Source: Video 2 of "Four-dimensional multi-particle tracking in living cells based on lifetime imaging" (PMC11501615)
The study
The authors combine a double-helix point spread function (DH-PSF) microscope with a streak camera to record the 3D position and fluorescence lifetime of several particles in one snapshot, over about 4 µm of depth.

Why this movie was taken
It is the raw streak-camera data of the cell experiment. Fluorescent 100 nm carboxylate-modified microspheres (emission peak 550 nm) were added to RAW 264.7 macrophages at 37 °C as model foreign bodies, and recording began at once. The paper calls the cells living, but its methods also mention 4% paraformaldehyde before the beads were added. Single greyscale panel; only bead fluorescence is recorded, and cells are not labelled. Each bead gives two lobes: their midpoint gives x and y, and their angle gives z. The image is swept along y (vertical here, judging from the frames), so each bead is drawn out into a streak whose intensity decay length reports lifetime, not motion. Exposure 40 ms; frame interval and scale are not stated, and no clock is printed. Which streaks are the paper's two analysed particles is not marked.

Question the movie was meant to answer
How do the position and fluorescence lifetime of individual microspheres behave over time in these cells?

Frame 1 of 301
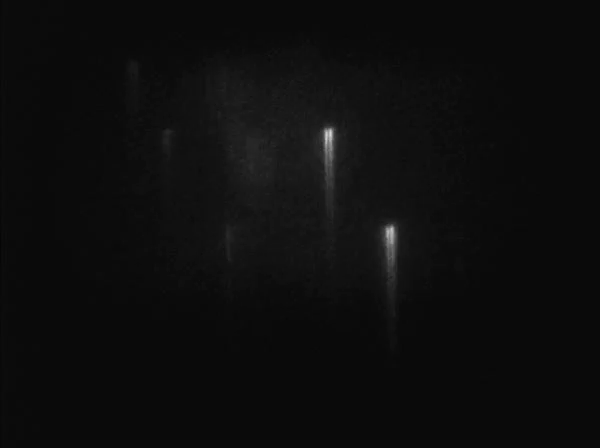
RAW 264.7 cells are mouse macrophages, which clear foreign particles. In macrophages generally, scavenger receptors bind negatively charged surfaces such as these carboxylated beads. At 100 nm a bead is small for classical phagocytosis, so a live cell would probably take it in by endocytosis or macropinocytosis, then carry it in vesicles along microtubules toward acidic lysosomes. The experiment asks whether bead motion in three dimensions, and the lifetime of the bead's dye, reveal its surroundings. If the cells were fixed, as the methods suggest, that machinery would be stopped, leaving adhesion, passive diffusion or drift.

At the start, two beads emit strongly and at least three others faintly. Each strong bead shows two lobes nearly level with each other, so the two probably sit at similar depths. Their emission is strongest at the onset and fades along the sweep, which is the dye returning to its ground state after excitation. The faint beads may lie away from best focus or be weakly excited, and the diffuse haze between the beads could be out-of-focus beads or cell autofluorescence. Because no membrane is labelled, this frame cannot tell whether any bead is free in the medium, stuck to a macrophage or inside one, and a single frame cannot show motion.

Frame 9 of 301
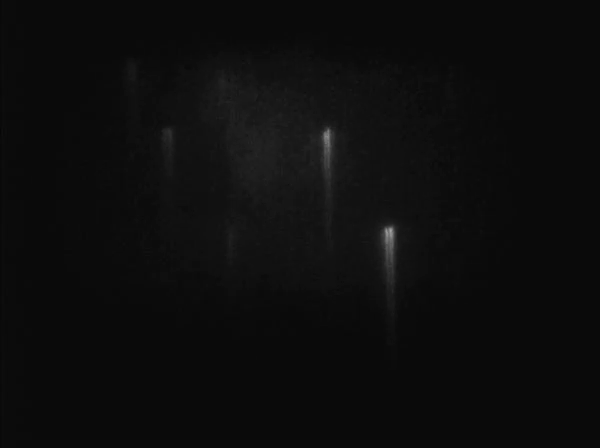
The two bright beads are held by something rather than floating free. A free 100 nm bead in water at 37 °C would diffuse roughly 0.7 µm along each axis during one 40 ms exposure, enough to blur its lobes, yet both stay sharp and nearly in place. This makes the free-in-medium option from the first note unlikely for these two, and suggests attachment to a macrophage or the glass, or confinement inside a cell.

The upper bright bead nevertheless changes depth. Its lobes start level, then tilt and draw closer together sideways as it dims, while the lower bead's lobes stay nearly level. A focus drift should have turned both pairs, so this axial movement is probably local: a loose tether, membrane movement or crowded cytoplasm could each produce it. The slight sideways shift shared by both could be stage drift. One faint bead brightens as another weakens, perhaps also through depth changes. The bright beads' decays show no clear change, so dimming alone does not indicate a shorter lifetime.

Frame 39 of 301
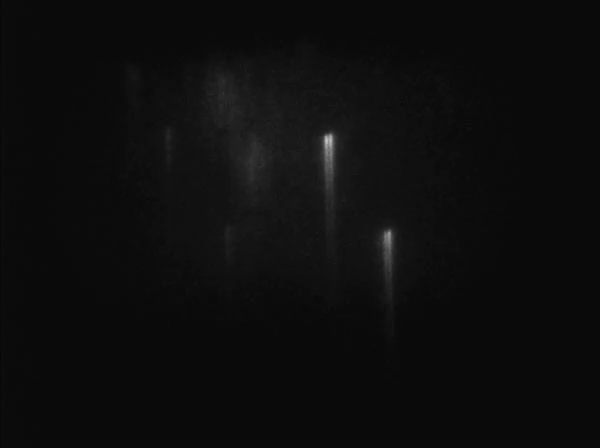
The two bright beads each make an excursion in depth and come back, but not at the same time. The upper bead, tilted before, gradually returns to nearly level lobes and brightens, so it is close to its starting depth again. The lower bead's lobes draw together and tilt the way the upper pair had by about frame 17, stay tilted for some ten frames, and are nearly level again by frame 39. In the first part of the interval the lower bead turns away while the upper one no longer does, so a shared focus drift cannot explain its excursion. Reversals like these fit beads rattling on loose tethers or in small pockets better than steady inward transport. The small shift along the sweep that both share is probably stage or timing drift.

The haze condenses into two separate patches, which favours out-of-focus beads moving toward focus over static autofluorescence, while a faint bead beside them fades slightly. Passive motion could produce all of this, so it does not show that the macrophages are alive or have taken up beads. The upper bead's longer visible tail follows its brightening and is not itself evidence of a longer lifetime.

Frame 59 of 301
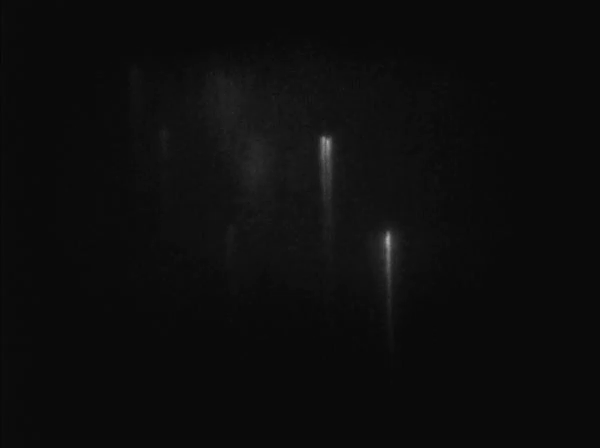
The lower bright bead now travels in depth in one direction, while the upper one moves the opposite way and about half as far. The lower bead's lobes turn steadily by some 60 degrees until they nearly line up along the sweep and merge into one streak. If the lobes make about half a turn over the 4 µm range, that is roughly 1.4 µm, and unlike its earlier excursion it does not reverse here. A small pocket or short tether now seems less likely for this bead. A moving membrane, a long flexible attachment or slow vesicle transport could carry it that far, and without the frame interval its speed cannot separate active from passive motion.

The upper bead's lobes pass through level and tip the other way as it dims and edges sideways. The lower bead hardly shifts sideways, so this is not stage drift. The faint bead below the haze is weaker by the end, probably leaving focus.

The merged streak sums two overlapping decays, so its brightness and length alone do not report a lifetime change. The hazy patches stay diffuse, giving no further sign of beads coming into focus.

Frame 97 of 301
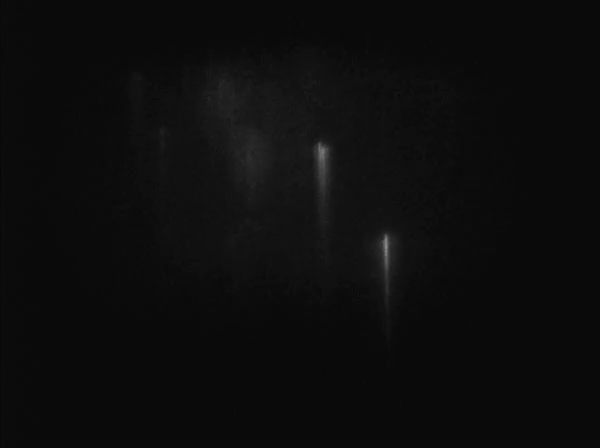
The lower bright bead has stopped its one-way travel in depth and is now held near its new level. Its lobes stay merged into one narrow streak throughout, whereas sizeable further axial movement should have separated them sideways. It has probably reached the limit of its tether or stuck at a new site. A paused vesicle is possible if the cells are alive, but steady transport now has less support.

The upper bead does the reverse, staying nearly level at first, then shifting in depth late in the interval. Its lobes tilt, draw together and dim, and since the lower bead does not turn with it, the movement is again local. Both beads share a small shift sideways and along the sweep, probably stage or timing drift, but the upper one shifts somewhat further and so may also be moving laterally.

The upper bead's shorter visible tail accompanies its dimming and overlapping lobes, so it does not establish a lifetime change.

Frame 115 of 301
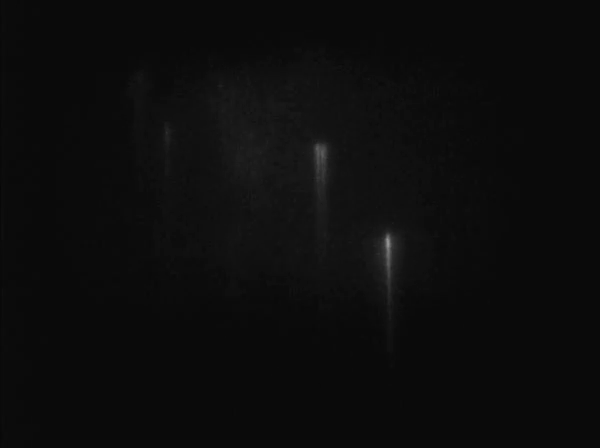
The upper bright bead returns toward its earlier depth, while the lower one stays held. The upper lobes, tilted and drawn together at first, become more level and separate into two parallel streaks. This second reversal supports a bead rattling in a pocket or on a flexible attachment, rather than one carried steadily inward. The lower bead remains a single narrow streak, so it shows no resolvable change in depth, and its hold seems firmer.

A faint bead away from this pair brightens slightly and creeps toward them. It moves further than either bright bead, and the upper bead edges the opposite way, so stage drift alone cannot explain the motion. This bead is probably also loosely held, but passive wandering and live-cell transport both remain possible.

The upper bead dims at the end without its lobes closing up, so this dimming is not clearly a depth change. Its tail fades along with the onset, giving no evidence of a shorter lifetime.

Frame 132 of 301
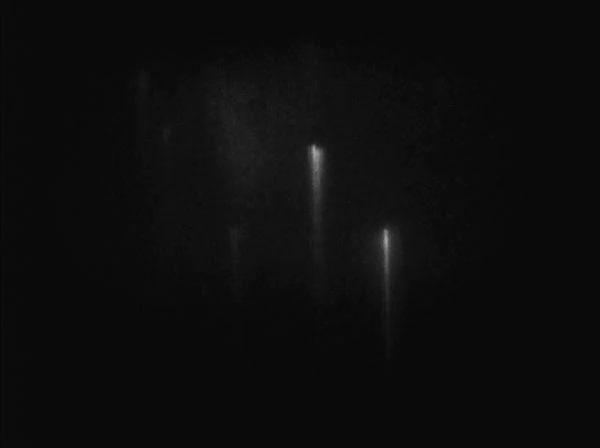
The upper bright bead leaves its near-level position again, making a third turn in depth that fits repeated wandering within a pocket or on a flexible attachment. Its level, separate lobes gradually tilt and draw partly together as the bead edges sideways, away from the lower one. The lower bead remains one narrow streak, so its depth still looks held, but its onset creeps earlier along the sweep while the upper bead's does not. Shared stage or timing drift cannot explain that difference. The lower bead is therefore probably less rigidly fixed than I suggested, perhaps sliding with the membrane or on a slack tether.

Two faint beads also change: the one that had brightened fades, while another appears below the haze and persists. They probably move out of and into the recorded depth range, although bleaching could contribute to the fading. None of this distinguishes passive motion from live-cell transport. Both bright beads brighten at the end, possibly through stronger excitation, so the upper bead's longer visible tail does not show a lifetime change.

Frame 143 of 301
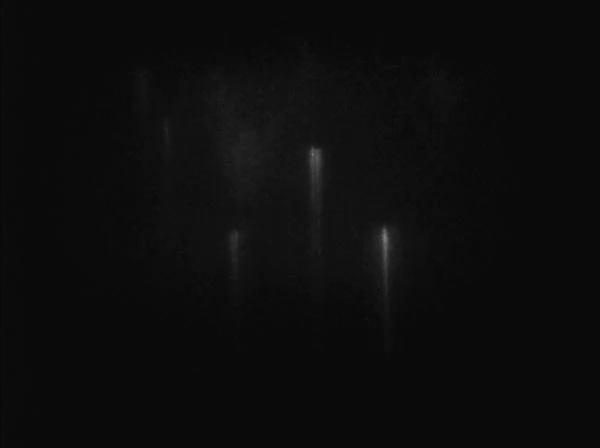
A third bead has probably moved into the recorded depth range, so exchange between focus and haze involves more than the two bright beads. The bead below the haze, weak before, brightens more than twofold over about ten frames and its onset sharpens, with a hint of two lobes. Stronger excitation across the field cannot explain this, because both bright beads end dimmer. Of the two faint beads beyond the haze, the one nearer the bright pair, which had faded, also recovers before weakening slightly, so bleaching is an unlikely cause of that fading. A faint diffuse glow also appears on the far side of the upper bright bead, probably another bead well out of focus.

The upper bead returns toward its near-level depth, its tilted lobes becoming more level and separate, which again fits wandering in a pocket or on a flexible attachment. The lower bead remains a single streak, held in depth, with its onset creeping only slightly earlier while the upper bead's moves slightly later. Thermal motion of attached beads could produce all of this, so uptake remains undemonstrated. The upper bead's shorter visible tail follows its dimming and does not show a lifetime change.

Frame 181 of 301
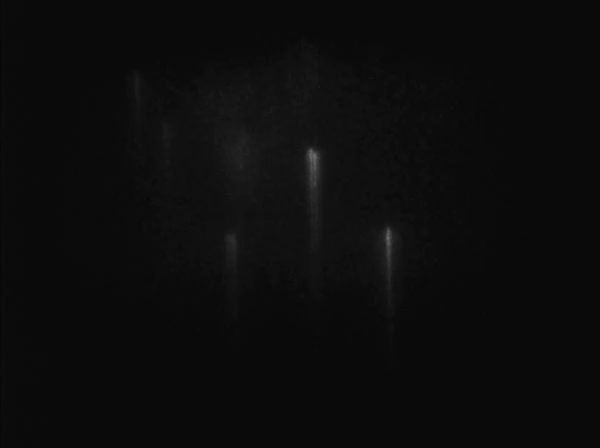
The two bright beads wander apart sideways, so each still moves by itself. The lower bead edges away from the upper, which shifts the opposite way late in the interval, and stage drift cannot do both. The lower bead's creep along the sweep also reverses, supporting a slack attachment over steady carriage. The upper bead stays moderately tilted until its lobes tip further at the end, a smaller depth excursion than its earlier one.

Another particle probably passes near the recorded depth: a diffuse patch beyond the upper bead brightens abruptly at frame 146, weakens within about ten frames and is gone by the end. The third bead dims modestly but stays in range, and the faint bead farthest from the pair sharpens from haze into a streak, probably by approaching focus.

The lower bead dims late and loses its surrounding glow. The upper bead and the background also weaken a little then, so slightly weaker excitation may contribute, but the lower bead loses proportionally more, and a small axial shift could add to it.

Brownian motion of attached beads is sufficient for all this. The lower bead's shorter visible tail accompanies its dimming and does not show a lifetime change.

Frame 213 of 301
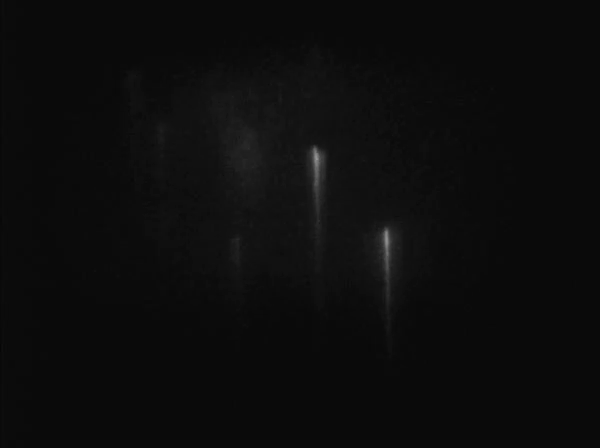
The upper bright bead makes its largest depth excursion of the recording so far. Its lobes are already tilted at the start, ease back briefly, then turn progressively to about 60 degrees from level and almost merge into one streak, while the lower bead's single streak shows no resolvable turn. The upper bead passed the opposite tilt early in the recording, so it has covered roughly 100 degrees in all, about 2 µm if half a turn spans 4 µm. That is comparable with the lower bead's change in depth, but spread over many reversals.

The two beads also drift back toward each other sideways, reversing their recent separation. The third bead shifts the same way as the upper one and weakens unevenly, while the two faint beads farthest from the pair edge the opposite way and fade, probably by leaving focus. A single stage drift cannot explain these opposing movements. Thermal motion on flexible attachments can, so neither uptake nor live-cell transport is needed.

The lower bead's late dimming was partly flicker, since its light and surrounding glow recover and keep fluctuating. Both bright beads have nevertheless lost about a third to a half of their starting light on average, probably through bleaching. The upper bead's brighter final streak sums overlapping lobes, so its length alone does not show a lifetime change.

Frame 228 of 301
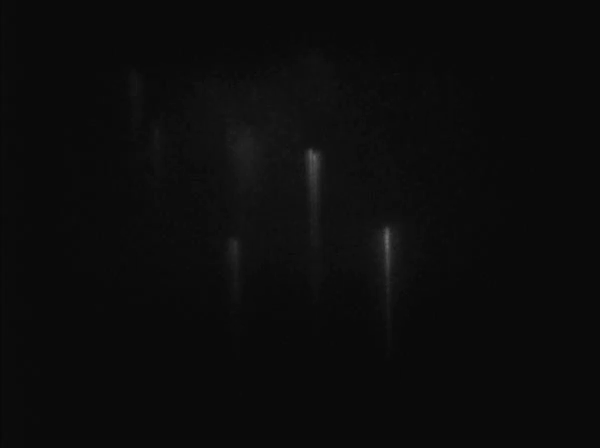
The upper bright bead comes back from its deep excursion, again the to-and-fro of a loosely held particle rather than one being carried inward. Its nearly merged lobes separate and become less steep, though a clear tilt remains, so the return is incomplete. The lower bead stays a single streak with no resolvable turn, which again argues against focus drift.

The upper bead also edges away from the lower one, and one of the faint distant beads moves the same way and further. The lower and farthest beads do not follow, and the third bead drifts that way only slightly, so stage drift alone does not explain this. Each bead is most simply moving by itself, although a shared moving support, such as one cell's surface, cannot be excluded without a membrane label.

The third bead brightens by about half over a few frames near the end, before the bright beads change, so this is probably its own flicker or a small depth shift. Between frames 227 and 228 the bright beads and the diffuse background all dim together, which points to weaker excitation rather than to anything at the beads. The upper bead's shorter visible tail there follows that dimming and does not show a lifetime change.

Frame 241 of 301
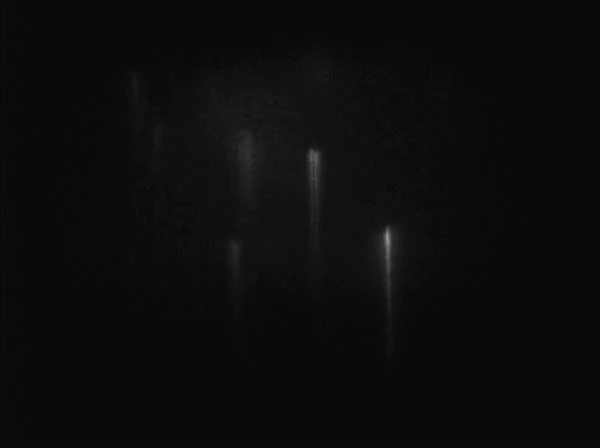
Another bead has probably moved toward the recorded depth range, out of the haze between the upper bright bead and the faint ones. The haze stays diffuse at first, then narrows and gains a definite onset and a decaying tail, which it keeps to the end. Static cell autofluorescence would not be expected to condense like this, so the frames strengthen the earlier reading that at least part of the haze is out-of-focus beads. The streak is still broad and its lobes are unresolved, so its depth cannot be read.

The upper bead continues the return it had begun: its tilt shrinks to about 20 degrees and its two lobes are well separated, although not yet quite level. The lower bead stays a single streak, so a common focus drift is unlikely to explain both changes. Attached beads moving thermally remain sufficient, and uptake is still undemonstrated.

The field-wide dimming passes within a few frames as the background recovers. The third bead's brightening was brief, since it fades again almost at once. The lower bead's late brightening may be flicker too, and says nothing about its lifetime.

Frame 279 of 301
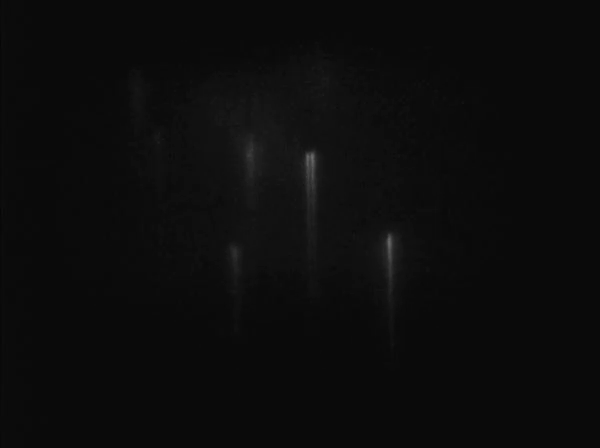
The bead emerging from the haze changes depth further, and is now resolved well enough to count as a separate particle. Its broad glow narrows into a thin streak about midway, stays thin for some fifteen frames and widens slightly again at the end. It has either come closer to focus or turned its two lobes into line with the sweep, and both mean axial movement. This further supports beads, rather than autofluorescence alone, as a source of the haze.

The upper bright bead loses its remaining tilt within about ten frames, passes through level and then rests near its starting depth, with its lobes separate. The lower one remains a single streak. The upper and emerging beads edge toward each other while the lower moves slightly away, so stage drift cannot explain all of it. The bright beads and the third all start later along the sweep, suggesting shared drift; the lower and third shift about twice as far as the upper, so they probably also move themselves.

Thermal motion of attached beads still suffices, without uptake or transport. Brightness flickers, but the bright beads' decays show no clear lifetime change within this interval.

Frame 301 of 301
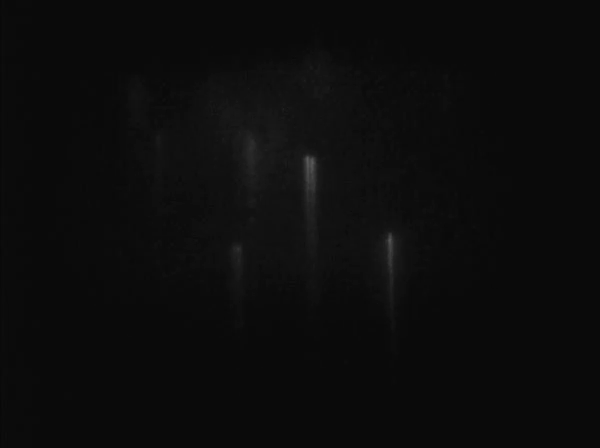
The bead that had emerged from the haze moves back out of focus, so its approach was another reversible excursion in depth rather than steady travel toward a destination. Its streak stays distinct for about ten frames, then broadens and dims unevenly, leaving a diffuse glow by the end. Bleaching alone would not broaden it.

The third bead probably shifts in depth too: its onset flattens, with a hint of two level lobes, as it edges toward the upper bright bead. The upper bead rocks through level twice and ends slightly tilted, and its onset creeps later along the sweep while the lower bead's barely changes, so shared stage or timing drift cannot explain this. The lower bead remains one narrow streak, still held near the depth it reached early on.

By the end the upper bead has crept several lobe spacings from where it began, so it was not held at one fixed site, whereas the lower bead is back near its starting sideways position. Both now decay about 15% more slowly than in the opening frames, at about half the starting brightness. A change shared by beads that moved so differently is more likely to come from bleaching of the dye or the instrument than from a new cellular compartment. Uptake and transport by the macrophages are not shown.

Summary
Macrophages clear foreign particles, and in living ones a 100 nm carboxylated bead would probably bind scavenger receptors and enter by endocytosis. This movie shows only the beads, so neither binding nor uptake is visible, and the cells may have been fixed.

At frame 1 the two bright beads show nearly level lobes, so they probably sit at similar depths. The lower bead tilts and returns by frame 39, then turns steadily, by about 60 degrees from frame 39 to 59, roughly 1.4 µm if half a turn spans 4 µm. It stays near that depth through frame 301. The upper bead swings between opposite tilts (frames 9, 97, 132, 213), covering about 100 degrees or 2 µm, and ends near level. A third bead brightens by frame 143, and another comes out of the haze around frames 241–279, then blurs again.

Comparing first and last frames changes my reading. The upper bead has crept about three lobe spacings sideways and five along the sweep, whereas the lower one moved hardly at all sideways and about one and a half along the sweep. Rattling in a fixed pocket does not explain that creep. Both bright beads also lose about half their light and decay about 15% more slowly.

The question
The movie answers this partly. For position, it shows that beads move independently: the lower one changes depth and stays (frames 39, 59, 301), while the upper one reverses in depth (frames 97, 115, 213, 241) and gains net displacement (frames 1, 143, 301). The lower bead's sideways wandering levels off, as expected for confinement; the upper bead's keeps growing. Speeds and distances in the plane cannot be given without the frame interval and scale.

For lifetime, the decay constant rises by about 15% in both bright beads, mostly before frame 160, and the third bead seems to follow. Momentary flicker does not change it, and neither does scaling the early streaks to half brightness. The single, nearly motionless bead in the paper's other movie also lengthens slightly, by roughly 5%, as it dims by about 70%. The shared rise therefore does not by itself report a new environment. In nanoseconds it needs the sweep calibration. The frames do not show whether beads were inside macrophages or whether the cells were alive.

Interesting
1. The upper bead creeps across the field while the lower one stays confined sideways. They separate sideways but converge along the sweep, so their total spacing hardly changes, and stage drift cannot do this. Virus particles on living cells show the same repertoire of diffusion, actin-driven drift and confinement [PMC2777510], but slow diffusion alone would also fit. I am confident of the movement, unsure of the cause. Test with a membrane label, and compare live, actin-inhibited and fixed cells.

2. The lower bead changes depth early and then holds its new level, while the upper one keeps reversing. The lower bead may have gained firmer contacts or entered a tighter compartment. I am fairly sure of the contrast in behaviour, but the mechanism is a guess. Test with mean squared displacement in depth alongside membrane and endosome markers.

3. Decays lengthen together although the beads moved differently, and the lower bead's decay keeps lengthening well after it reached its new depth. Illumination itself can lengthen the lifetime of some dyes [PMC11543600], and bleaching could relieve self-quenching in a densely loaded bead. Warming, instrument drift or a slow change in the medium remain possible. I am confident of the rise, unsure of the cause. Test with the same exposure on beads fixed to glass, at low and high excitation, before reading lifetime as pH or viscosity.

